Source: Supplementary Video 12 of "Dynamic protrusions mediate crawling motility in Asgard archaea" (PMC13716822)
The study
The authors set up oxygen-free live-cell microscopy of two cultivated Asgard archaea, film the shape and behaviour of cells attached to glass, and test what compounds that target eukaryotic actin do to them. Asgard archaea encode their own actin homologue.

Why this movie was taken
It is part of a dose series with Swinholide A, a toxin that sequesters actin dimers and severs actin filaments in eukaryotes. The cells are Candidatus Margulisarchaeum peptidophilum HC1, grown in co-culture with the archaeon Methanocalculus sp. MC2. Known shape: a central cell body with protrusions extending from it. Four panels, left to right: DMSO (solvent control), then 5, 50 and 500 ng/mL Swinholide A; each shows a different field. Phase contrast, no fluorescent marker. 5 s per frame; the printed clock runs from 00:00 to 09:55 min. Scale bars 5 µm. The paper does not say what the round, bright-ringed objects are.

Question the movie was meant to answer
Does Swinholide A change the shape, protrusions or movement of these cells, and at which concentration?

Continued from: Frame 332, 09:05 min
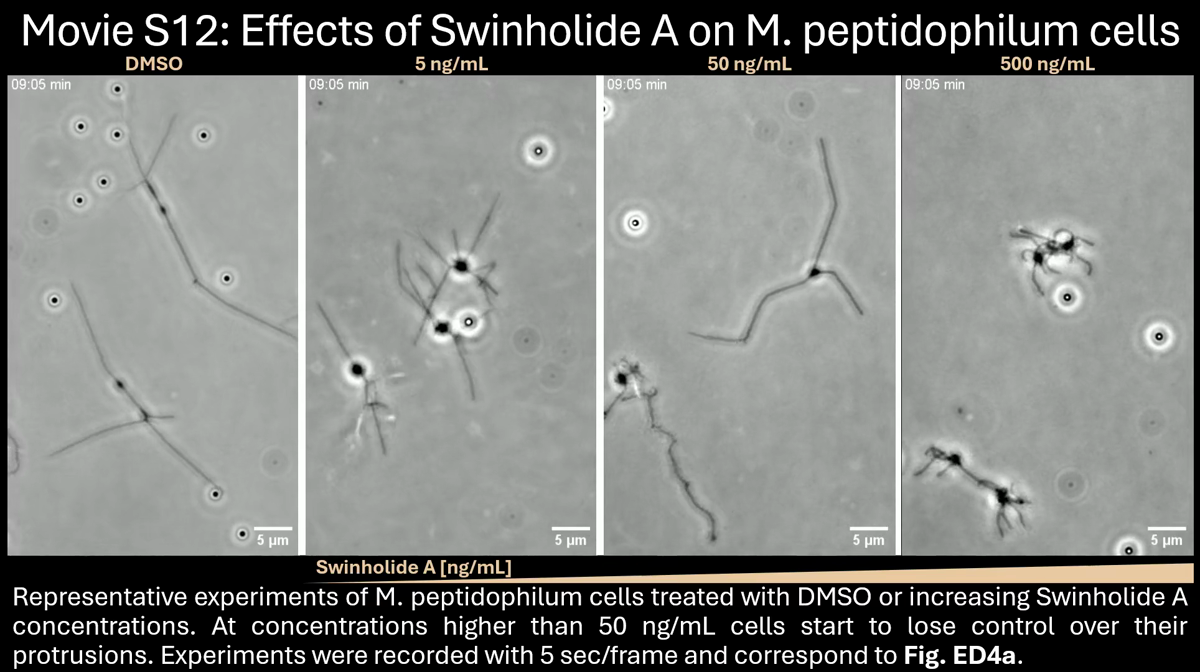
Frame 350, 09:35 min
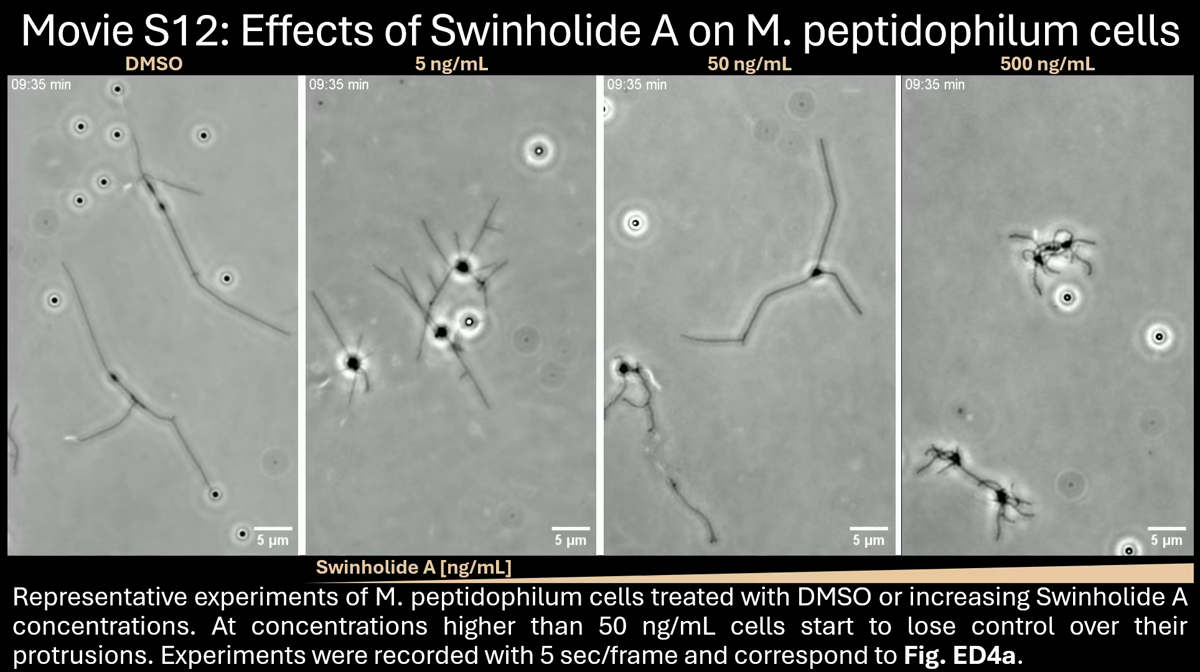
At 5 ng/mL, *M. peptidophilum* takes up its trailing stalk and brings its rear arms back onto the body. The lower cell's stalk shortens from about 5 µm at 09:05 to about 2 µm by 09:20, and by 09:30 a straight rear arm of 8–9 µm springs directly from the body. The body advances only about 1 µm, so the branch point has mostly been drawn in; retraction of the stalk, or flow of its membrane into the body, would do this. By 09:35 only short arms remain in view, but the long one has probably lifted rather than withdrawn within 5 s. The leading arm stays down. The middle cell straightens its bent left arm by 09:10, and a lifted branch settles beside it as a fork by 09:35.

In DMSO, the lower cell advances its front tip and rear junction by roughly 2–3 µm, leaving its right arm kinked, while the upper cell swings a side arm at its front junction from forward to sideways.

At 50 ng/mL, the three-armed cell's lower-left tip lifts briefly at 09:25 but again lies outward, so this placement is more persistent than I expected. Its neighbour's arm lifts and fades mid-length, tip nearly fixed. At 500 ng/mL, arms still flex without outreach.

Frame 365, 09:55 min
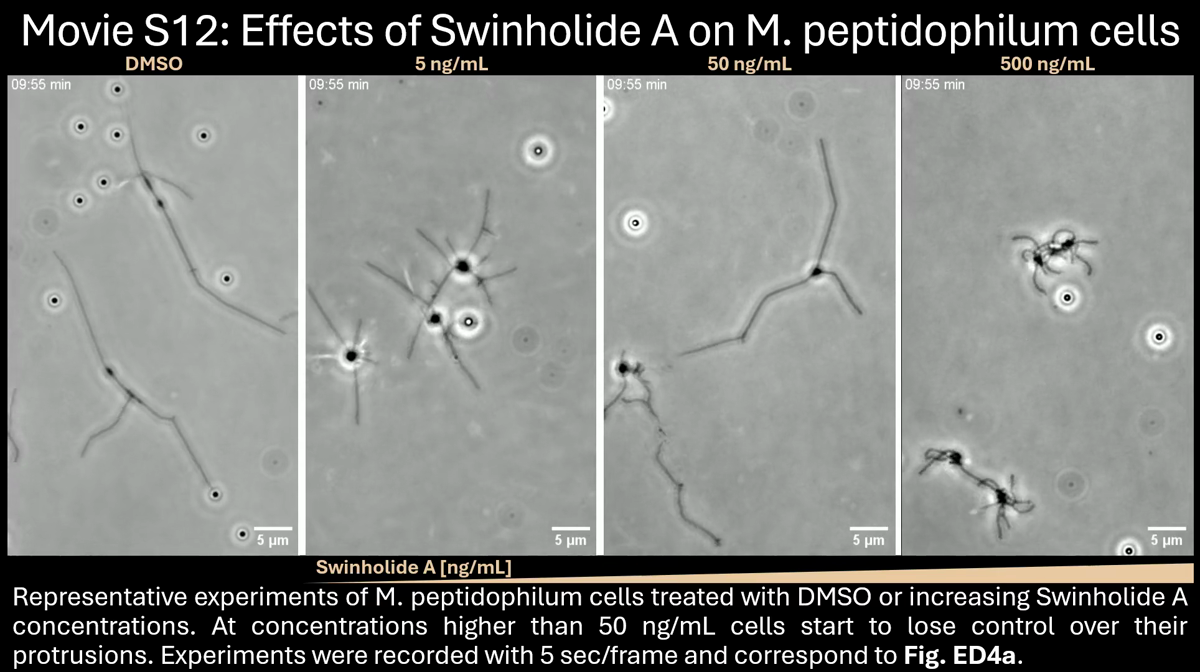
At 5 ng/mL, *M. peptidophilum* still holds a long rear arm, now rooted directly in the body: the lower cell's arm reappears lifted at 09:40, lies on the glass by 09:45, then swings round to point straight back, roughly 8–9 µm long. That is too fast for regrowth, so this arm had only lifted. The stalk that once carried it has not returned, which supports real uptake of the stalk. The middle cell's body advances about 2 µm toward its left arms; its opposite arm bends, then straightens as its tip follows, as if tension returned.

In DMSO, the lower cell's lifted rear end settles and its front arm reaches about 2 µm farther.

At 50 ng/mL, the three-armed cell's outer left segment pivots again, so that placement was brief after all. Its lower-left arm nevertheless ends about 5 µm longer than at the start and its lower-right arm 3–4 µm shorter. Its neighbour's arm lifts until 09:45, then settles wavy, tip nearly fixed. At 500 ng/mL, arms only flex.

Across the movie, lasting outreach is lost clearly only at 500 ng/mL, while 50 ng/mL looks intermediate and varies between cells. Disrupted Asgard actin would explain this, but actin is not visible and each dose has one field.

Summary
*M. peptidophilum* reaches out with long arms, grips the glass locally, and moves dense contents along a leading arm, leaving old junctions behind as branch points. In DMSO, the upper cell's dense part travels roughly 25 µm between 03:50 and 09:55, while arms fork, join, lift, swing and settle again. At 5 ng/mL, the lower body advances in steps (01:50, 04:25, 05:50), swaps its leading arm (05:00), takes up its trailing stalk (09:30) and ends about 19 µm from its start. The middle cell moves and reverses, while the upper cell keeps its body in place. At 50 ng/mL, bodies shift only about 2–3 µm. One cell lengthens one arm by about 5 µm and shortens another by 3–4 µm, with buckling and corners; its neighbour's arm waves between nearly fixed ends and, from about 04:40, lifts in roughly half of the frames. At 500 ng/mL, bodies move less than 1 µm while short, curled arms keep bending and swinging; a lifted arm reaches about 5 µm several times but never settles. A scaffold of the actin homologue probably supports arm extension and stiffness, but adhesion also matters, and fast changes in visible length often reflect lift-off.

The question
The movie answers partly. At 500 ng/mL, protrusions are short and curled and body travel is absent (00:00, 03:50, 09:55). Motion itself is not lost: the arms rearrange every few seconds, but about half of the cells' footprint is unchanged after 5 min, against roughly 10–30% in DMSO and at 5 ng/mL. Lasting, placed outreach is what is missing. At 50 ng/mL, body travel is already small, although one cell still extends an arm (07:55) while another's becomes unstable (05:50, 09:55). At 5 ng/mL, two of three cells travel and re-place arms much as in DMSO, so loss of function is not evident. This agrees with the printed caption, which puts loss of control above 50 ng/mL, and with the same study's *L. ossiferum* series, whose caption describes protrusions becoming curved and wavy above that dose. The altered shape at 500 ng/mL is present from the first frame, so its onset is unseen. The study's Movie S11 of *M. peptidophilum*, whose caption names no toxin, also contains a short-armed cell that stays in place for over 9 min, so a few such cells cannot prove a toxin effect. One field per dose and unlabelled actin leave cell variation and indirect toxicity open.

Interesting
1. Dense contents move along an arm while the old junction stays behind as a branch point (5 ng/mL, 03:50–05:50; DMSO, 05:30). This could be traction-driven crawling or internal flow; the authors' captions describe pulling by front protrusions and gliding in *L. ossiferum*. I am confident of the movement, not its cause. Labelled membrane and DNA, with beads to map traction, would separate these.

2. At 50 ng/mL, the three-armed cell's arms become straight segments meeting at corners (07:55, 09:55). Corners could mark severed or weakened scaffold, or grip points. Low confidence in a toxin effect, because arms in DMSO and in Movie S11 also form sharp corners. Cryo-tomography at corners and interference reflection imaging of adhesion would test this.

3. Bodies look compact and bright-edged at 5 ng/mL but slender and drawn out in DMSO (00:00, 09:55). Low toxin need not be the reason: Movie S11 shows both forms, and one cell there changes from slender to compact within about a minute. The body may simply round up when arms pull in many directions and draw out when one direction dominates. Filming the same cells before and after adding toxin, with volume measured, would decide.

